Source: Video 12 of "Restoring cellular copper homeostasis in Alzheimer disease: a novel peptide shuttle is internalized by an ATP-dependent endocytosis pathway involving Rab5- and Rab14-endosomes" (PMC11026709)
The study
The authors made a peptide, AKH-αR5W4, that joins a Cu(II)-binding part to a cell-penetrating part, intended to correct copper imbalance in Alzheimer disease. They examine whether and how it gets into cultured cells, using drugs, Rab silencing and Rab-GFP markers.

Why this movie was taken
It shows living PC12 cells (a sympathetic neuronal cell model) given the peptide with no drug, for comparison with drug-treated cells. Red is the rhodamine B fluorophore on the peptide; no other structure is labelled. Cells received 10 µM peptide for 5 min and were then filmed by confocal microscopy, in a single panel. The printed clock runs from 00:00 to 19:50 (min:s); the caption says it counts from peptide addition. The caption gives one frame per 30 s, but 120 frames over this clock imply about 10 s. No scale bar is given.

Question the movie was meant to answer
Where is the peptide signal in untreated PC12 cells, and does its distribution change over about 20 min?

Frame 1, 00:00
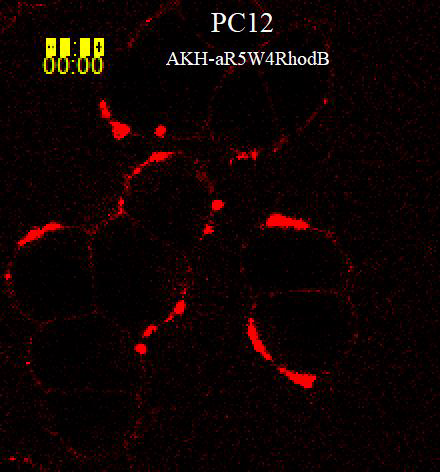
These PC12 cells, grouped in tight clusters, are meeting a peptide designed to carry Cu(II) inward: AKH probably holds the metal through its amino-terminal histidine motif, while the arginine- and tryptophan-rich part should drive binding to the cell surface. In related arginine/tryptophan peptides, both residues promote binding to glycosaminoglycans and lipid membranes, and entry by endocytosis and by direct translocation can run together [PMC12284625]. Endocytosis would give internal puncta; direct crossing would fill the cytosol and often the nucleus. The movie asks which pattern, if either, develops in cells with no inhibitor.

At this point the peptide is held at the cell periphery. Rhodamine B traces the cell outlines, and the interiors, cytoplasm and probable nucleus alike, are darker than the medium, so the medium probably still holds free peptide that the cells exclude. Binding is very uneven: thick crescents and round clumps sit mostly on surfaces facing the medium, while cell–cell contacts carry only a thin line, probably because the peptide reaches them less easily. The crescents could be peptide-rich membrane domains, ruffles or surface aggregates; with no membrane marker, peptide just beneath the membrane cannot be excluded. Surface binding is already established at clock zero, which fits the 5 min pre-exposure, but cationic peptides can bind quickly, so it does not fix when the peptide was added.

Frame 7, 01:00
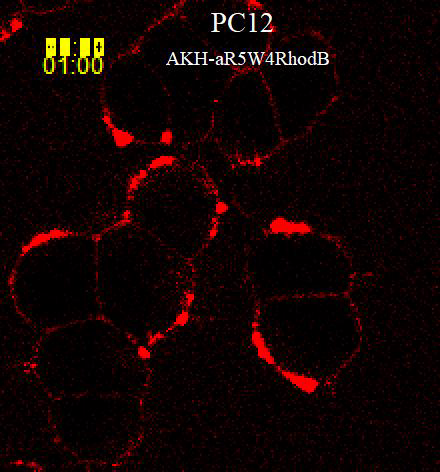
The peptide is still accumulating on the plasma membrane, and it is now reaching surfaces that were poorly labelled. Thin outlines have become more continuous around most cells, and several cell–cell contacts, in the upper cluster, the left cluster and the right-hand pair, are clearer than a minute ago. Peptide probably seeps from the medium into the narrow clefts and binds both facing membranes; spreading within the membrane could contribute. A small focus shift could also sharpen these edges, since the whole field drifts slightly, so the gain is tentative.

The thick crescents and clumps keep their places on the same cells, which suggests stable peptide-rich sites rather than quickly exchanging ruffles. Patches on the central cells thicken and thin again within the minute, so that is not net growth. Cytoplasm and nuclei remain dark, with no distinct internal puncta: binding is running ahead of any detectable entry.

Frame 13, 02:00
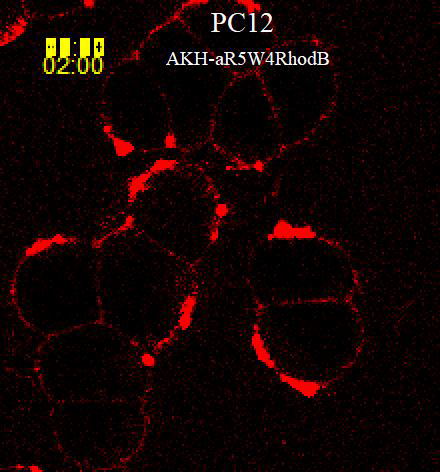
The PC12 cells still hold the peptide at the plasma membrane, and binding continues to build more slowly than in the first minute: signal over the cells rises by about a seventh between 01:00 and 02:00. On the upper central cell, the beaded crescent becomes thicker and more continuous. On the lower central cell, two neighbouring clumps on the medium-facing side form one elongated patch from about 01:20–01:30, but they already looked joined at 00:20–00:40 and thinned around 01:10. This fits a fixed peptide-rich site seen at slightly changing focus better than lasting fusion, and saturated signal hides how much peptide it holds.

Cell–cell contacts also keep or gain label. The contact between the two central cells is now traceable and about twice as bright as at the start, and the others, including that of the lowest pair, hold what they had gained. Peptide is therefore probably reaching the narrow clefts between cells and binding the facing membranes.

A grainy haze at the edges of the central cells, near their junctions, is probably obliquely sectioned membrane or fine surface protrusions. Cytoplasm and nuclei stay dark without persistent distinct puncta, so neither endocytosis nor direct cytosolic entry is detectable yet.

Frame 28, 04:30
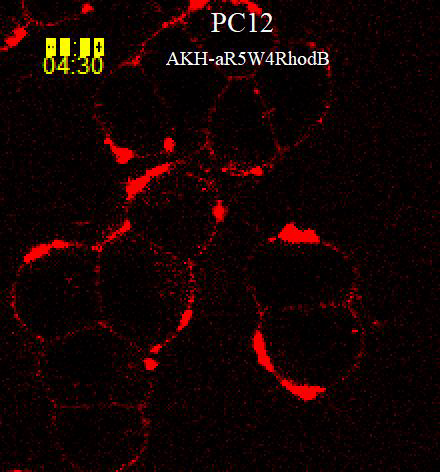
The PC12 cells still hold most of the peptide at the surface, but the first signs of possible entry appear in several cells. Discrete dots are visible from about 03:10 in the cell below the left one, on its side toward the lowest cell, and from about 04:10 in the left cell beside its contact with the lower central cell. They lie clear of the outlines and recur in the same part of each cell, so sparse endocytic vesicles are a reasonable guess, although only one to five are seen at a time and none can be tracked.

In the lower central cell, fine grains persist beneath the medium-facing membrane and by 04:30 reach further inward, while the outline beside them stays traceable; the upper central cell gains sparse grains below its crescent. This weakens my earlier reading of the haze as only obliquely sectioned membrane, though tilted membrane or a focus change remains possible here. The rest of the interiors stay darker than the medium, giving no sign of bulk cytosolic or nuclear entry.

The elongated patch on the lower central cell shortens over the same period. Lateral spreading, release or local uptake could explain that loss, but saturation and focus prevent measuring any transfer inward. The two crescents on the lower cell of the right-hand pair stay separated by a thin gap.

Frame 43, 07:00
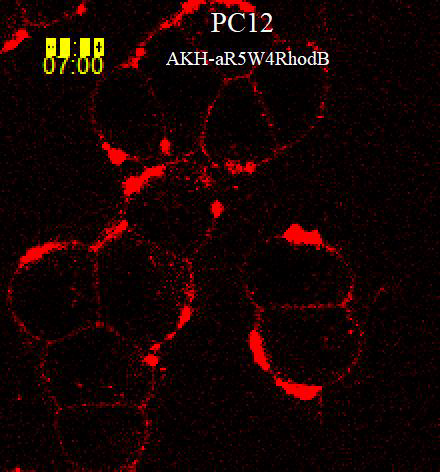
The PC12 cells still keep most of the peptide at the plasma membrane, while the evidence for entry becomes firmer. In the left cell, the dots beside its contact with the lower central cell rise from about two at 04:30 to five to eight by 06:50–07:00 and stay in the same part of the cell. The cell below keeps its few dots, and from about 05:40 dots also appear in the lower cell of the right-hand pair. Being clear of the outline, they are hard to explain as tilted membrane, so sparse endocytic vesicles are a reasonable guess. The lower central cell keeps its grains beneath the medium-facing membrane, with no clear further inward advance. None can be followed as a moving vesicle, and dark cytoplasm and nuclei still argue against bulk entry.

Many surface sites are steady in place: the right-hand pair's two lower crescents keep their positions and the thin gap between them. On the upper central cell, grains gather into a compact patch by about 05:40, then loosen by 07:00, which could be local remodelling or a small focus change. Faint threads reaching into the medium from the right-hand pair are probably peptide-coated filopodia or retraction fibres.

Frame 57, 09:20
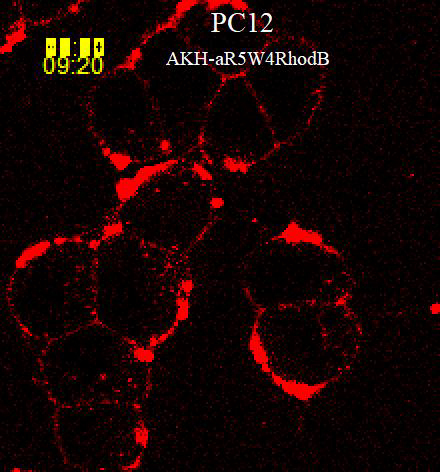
The PC12 cells now show stronger signs of taking peptide inside, although most remains at the plasma membrane. Internal grains are numerous in the left cell by about 07:50, thin out around 09:00 and return by 09:20, so a shifting section changes how many are seen. In the cell below it they rise from about three to eight, with several brighter dots well clear of the outline. Grains also appear in the upper cell of the right-hand pair, near the contact, and in the lower cell a short row of them borders the dark centre from about 08:10. Many thus lie around large dark central areas, probably nuclei, as expected for endocytic vesicles confined to the cytoplasm. This strengthens the endocytosis reading, but without an endosome marker or trackable movement it remains an inference. Bulk cytosolic or nuclear entry is still not detectable.

Surface sites persist, and a compact patch builds on the lowest cell's medium-facing side. The upper central cell's medium-facing patch condenses, loosens and condenses again; such reversals fit small focus shifts better than membrane remodelling.

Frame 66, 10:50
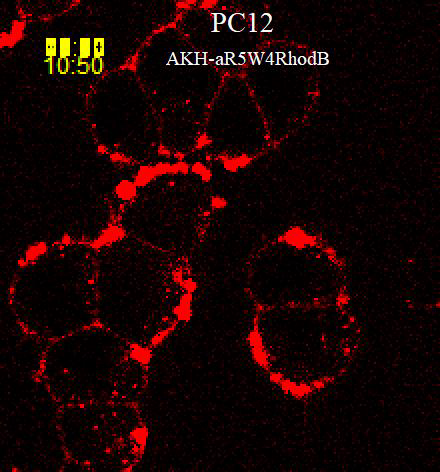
The PC12 cells now show their clearest internal peptide so far, chiefly in the lowest cell, where only a few grains lie near the medium-facing patch until 10:30, several more are present at 10:40, and about a dozen distinct dots are spread across the cell by 10:50. Grains also appear in a cell of the upper cluster and along the outer side of the right-hand pair's lower cell. Discrete dots well inside the outlines fit endocytic vesicles better than free peptide in the cytosol.

Their timing needs care: they emerge over about 20 s, while the left cell's grains thin out steadily from 10:00 and crescents in several cells break into beads by 10:50. Opposite changes in neighbouring cells suggest a section drifting to another depth, which exposes vesicles already present in one cell and leaves those of another, rather than a burst of uptake. For the same reason, the lower central cell's grains, now in brighter clumps beside its membrane, cannot be read as vesicles fusing or returning to the surface.

Most peptide remains at the plasma membrane, and large dark central areas still argue against nuclear entry.

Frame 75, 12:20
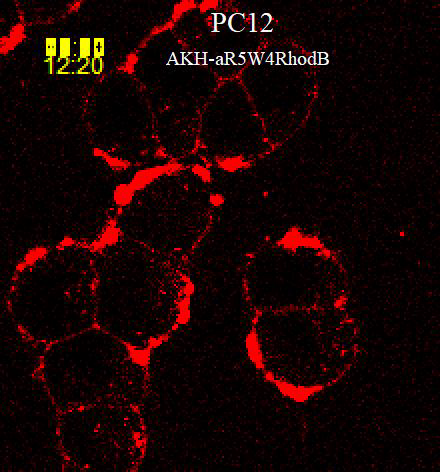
The PC12 cells probably hold peptide in sparse internal vesicles at several depths, while most of it stays on the plasma membrane. The lowest cell's internal dots persist to about 12:00, which makes them real structures rather than flicker, but they are sparser by 12:20. By then grains have reappeared in the left cell, beside its contact with the lower central cell, and outlines and crescents are smooth again across the field. This joint reversal supports the focus-shift reading of 10:50, so the fading dots are not evidence of peptide recycling, degradation or escape into the cytosol.

The lower central cell's grains likewise spread inward around 11:20, clump beside the membrane by 11:40–12:00, then spread again, so no net inward transport can be read from them. Discrete grains around large dark areas, probably nuclei, still fit endocytosis. No diffuse cytosolic or nuclear signal emerges, and the thick surface patches keep their places, so any uptake has not visibly depleted the surface pool.

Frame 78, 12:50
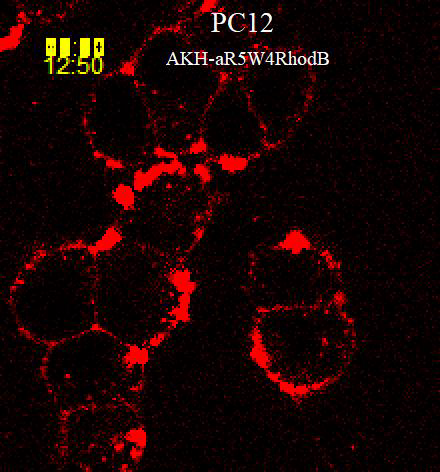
The PC12 cells shift between neighbouring views of what is probably the same peptide distribution, so most changes here are not transport. The upper central cell's crescent is joined to its round clump at 12:20, pinched at 12:30, fuller again at 12:40 and clearly separate at 12:50. The lower central cell's grains spread inward and condense beside the membrane on the same beat. Vesicles and membrane patches would hardly reverse together within ten seconds across different cells; a focal plane wavering in depth explains it better. The wavering also has a net direction: the left cell's grains, seen at 12:20, are nearly gone from 12:30 onward and hardly return at 12:40.

The lowest cell may be a real exception. Its medium-facing patch is thicker from 12:30 in every view, and by 12:50 several large, bright dots lie just inside it. They could be enlarged endosomes formed by local uptake or vesicle fusion, or folds of peptide-rich membrane cut by the section.

The right-hand pair's lower cell also keeps grains around a large dark centre, probably its nucleus. Most peptide remains at the surface, with no diffuse cytosolic or nuclear signal.

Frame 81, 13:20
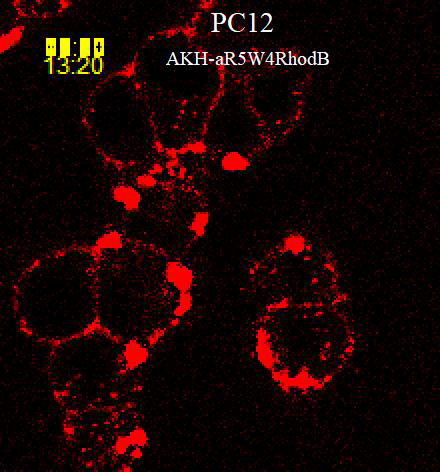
The PC12 cells probably hold more internal peptide than any single section shows, and by 13:20 it becomes visible in several cells at once. Grains fill in across the lowest cell and inside the upper cell of the right-hand pair in two steps, at 13:00 and again at 13:20, and a cell of the upper cluster shows more too; the left cell, by contrast, is almost free of grains. At 13:20 the upper central cell's crescent breaks into beads and several outlines, such as the left, right-hand and upper-right cells', draw inward. Smaller cell profiles suggest a section nearer the cell poles, passing through vesicles already present rather than catching a burst of endocytosis. The back-and-forth I described does not continue: that crescent stays apart from its clump throughout.

The lowest cell's large bright bodies remain in view and now partly join its patch, so they are real structures rather than flicker, but endosomes and folded membrane both remain possible. The upper central cell's medium-facing patch thickens over 30 s, perhaps by local peptide gathering, though focus could contribute. Dark nuclear areas remain.

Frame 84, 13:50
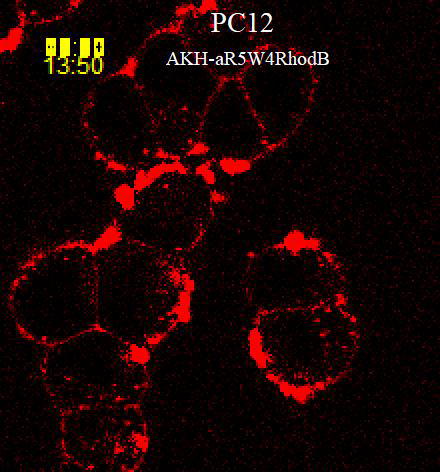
The PC12 cells still carry most of the peptide on the plasma membrane, and the section now probably passes nearer their widest part. The left and upper-right cells regain broader, smoother outlines, the upper central cell's beaded crescent becomes continuous, and internal grains largely vanish from the upper cell of the right-hand pair. Cell swelling could widen profiles but would not explain all these changes together, so the polar-section reading of 13:20 gains support.

The upper central cell's medium-facing patch shrinks from 13:30 and gives way to a thin outline by 13:50, while clumps appear higher on the same side. The local gathering I suggested was therefore probably a focus effect. The lower central cell's patch stays compact until 13:40, then its upper part loosens into inward-reaching grains, as in earlier reversals; this is not proof of uptake.

Grains in the right-hand pair's lower cell and beside the lowest cell's patch persist through the shift, which favours real internal vesicles, still without detectable cytosolic or nuclear filling.

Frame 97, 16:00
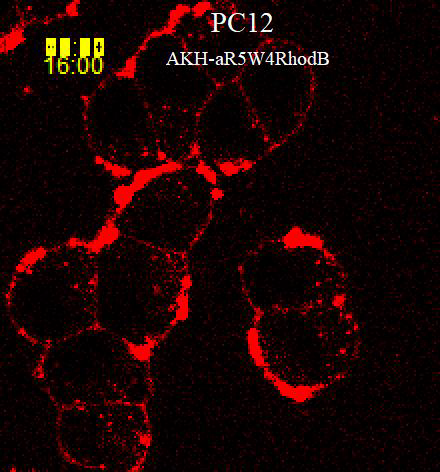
The PC12 cells probably hold a steady internal pool that the section now keeps in view. The left cell's grains reappear beside its contact with the lower central cell at 14:30, in the same ten seconds in which the upper central cell's crescent rejoins its clump smoothly and outlines widen across the field, so their return is a change of depth rather than new uptake. From then to 16:00 the section stays nearly constant and the grains stay too, in the same place and at about the same density as around 10:00. This favours real, lasting vesicles, but it does not show further accumulation in that cell.

The lower central cell likewise keeps grains spread inward from its medium-facing membrane, and the right-hand pair shows discrete dots along its outer side. The lowest cell's large bodies give way to scattered dots and a smaller membrane patch, so they too depended on depth.

The grains occupy one side of large dark areas, probably eccentric nuclei. In many cells, microtubule motors move endosomes toward the perinuclear region [PMC7737607]; that could apply here, though no dot can be tracked. Thick surface patches still hold most of the peptide, without diffuse cytosolic or nuclear signal.

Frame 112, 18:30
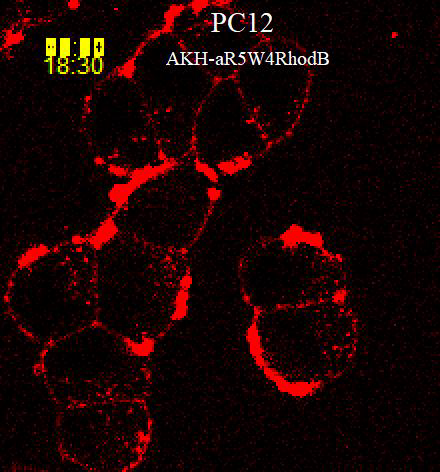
The PC12 cells now show internal peptide in cells of the upper cluster that had looked almost empty. The cluster's left cell gains several distinct dots near its lower edge, clearest from about 17:20 and still there at 18:30, and dots line the contact between its two right-hand cells. The section has been fairly steady since 16:00, so slow endocytosis is a reasonable guess, although a small change of depth could also bring these vesicles into view.

Elsewhere the pool changes little. In the left cell, grains beside its contact with the lower central cell are dense at 17:00, thin at 17:40 and dense again by 18:30, so their number still depends partly on focus, but their location does not. The right-hand pair's lower cell and the cell above the lowest one keep their grains in the same regions without a clear gain.

In the left cell and the right-hand pair's lower cell, grains lie across the dark, probably nuclear, area from the thickest crescent, and the upper central cell has a heavy crescent but few grains. Uptake directly beneath the patches is therefore not the whole story: vesicles probably form elsewhere too, or gather beside the nucleus after entry. The lower central cell, with grains next to its patch, is an exception.

Surface patches remain largely undiminished, and no cytosolic or nuclear filling appears.

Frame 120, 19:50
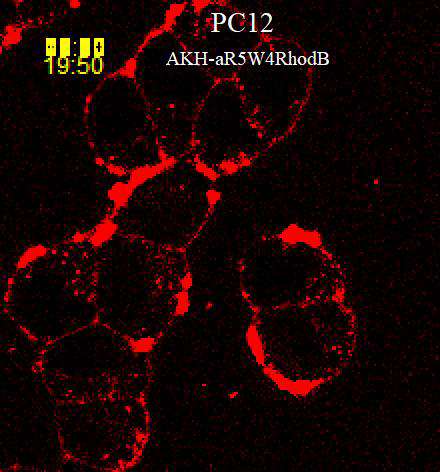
The PC12 cells end the film with two peptide pools: a dominant one at the plasma membrane and a small, punctate one inside. The left and lower central cells keep their grains in the same cytoplasmic regions, and the upper cell of the right-hand pair keeps a cluster near its contact with the lower cell, with no clear gain in this last interval. The upper central cell gains only a few faint dots, while the upper cluster's left cell shows fewer at the end, so focus still limits any count.

Over the whole film, grains go from undetectable to present in most cells, mostly beside large dark areas, probably nuclei. That fits slow endocytosis, with vesicles kept in the cytoplasm; without an endosome marker or inhibitor, this movie cannot prove the route. Signal over the cells roughly triples, with most of the gain before about 12:00 and little after, so surface binding seems to approach a plateau, although saturation hides further gain in the brightest patches. Thick surface patches persist, so binding outpaces uptake or is continually replenished from the medium. The dark centres brighten slightly, perhaps from out-of-focus peptide, but nearly all stay dimmer than the medium, so bulk cytosolic and nuclear filling is not seen. Spots passing through the medium, as at intervals earlier, are probably drifting peptide aggregates or debris, and no cell is seen releasing them.

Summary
AKH-αR5W4 probably binds PC12 cells through its arginine- and tryptophan-rich part; in related peptides both residues promote binding to glycosaminoglycans and membrane lipids [PMC12284625]. At 00:00, rhodamine B traces the cell edges, with thick crescents mainly on medium-facing membrane, and the interiors are darker than the medium, so free peptide is excluded. Surface signal then climbs quickly, at cell–cell contacts too. Between about 03:10 and 04:30, the first discrete dots appear inside the left cell and the cell below it, and fine grains lie beneath the lower central cell's membrane. From 07:00 to 10:00, grains are well inside several cells. Between 10:00 and 14:30, shifts in focus probably hide and reveal them, so rapid changes there are not evidence of transport. From 14:30 the section is steadier and the grains stay in view; by 19:50 most cells contain them, often beside a large dark area, probably an eccentric nucleus.

This fits slow endocytosis into vesicles held in the cytoplasm. The surface pool stays dominant: signal over the cells roughly triples, mostly before about 12:00, then nearly levels off. Copper was not imaged, so its delivery remains untested.

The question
The movie answers this partly. The location is clear: peptide lies mostly at the plasma membrane, with a smaller punctate internal pool, and no bulk cytosolic or nuclear filling is detectable, since nearly all the dark centres stay dimmer than the medium to the end. The distribution does change: interiors dark at 00:00 contain sparse dots by 04:30, many by 10:00, and grains in most cells at 19:50. Some cells, such as the left one, show little net gain after about 10:00, while cells of the upper cluster first show clear dots late, so uptake may differ between cells or depths.

The rate and amount of uptake remain uncertain because focus drifts, surface signal saturates, and grains cannot be tracked. Endocytosis is likely but unproven. In the study's azide and bafilomycin movies, surface label also builds up and some cells still hold grains, so comparing these single fields by eye does not settle the route. Surface labelling already present at 00:00 fits prior exposure but does not fix the start of uptake.

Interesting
1. Peptide binding is patchy within one cell, with crescents persisting from 00:00 to 19:50. They could mark heparan sulfate-rich domains, membrane folds or peptide aggregates. The pattern is certain, its cause is not. Heparinase treatment, a membrane dye and photobleaching recovery would separate these.

2. Clumps build where neighbouring cells meet at the cluster's outer edge, notably between the left and central cells, from a thin line at 00:00 to a thick patch by 12:20. Clefts may trap peptide, or adhesion sites may bind it. The gain is fairly sure, though focus could contribute. Z-stacks, an adhesion marker and washout would test this.

3. Internal grains gather on one side of the cell and do not scale with surface load: the upper central cell has a heavy crescent but few grains at 19:50. Vesicles may move to a perinuclear region, and uptake may differ between cells. I am moderately confident of the location, less of the difference, since one section misses vesicles. Nuclear dye, Rab5/Rab7 markers, nocodazole and volumetric per-cell counts would test both.

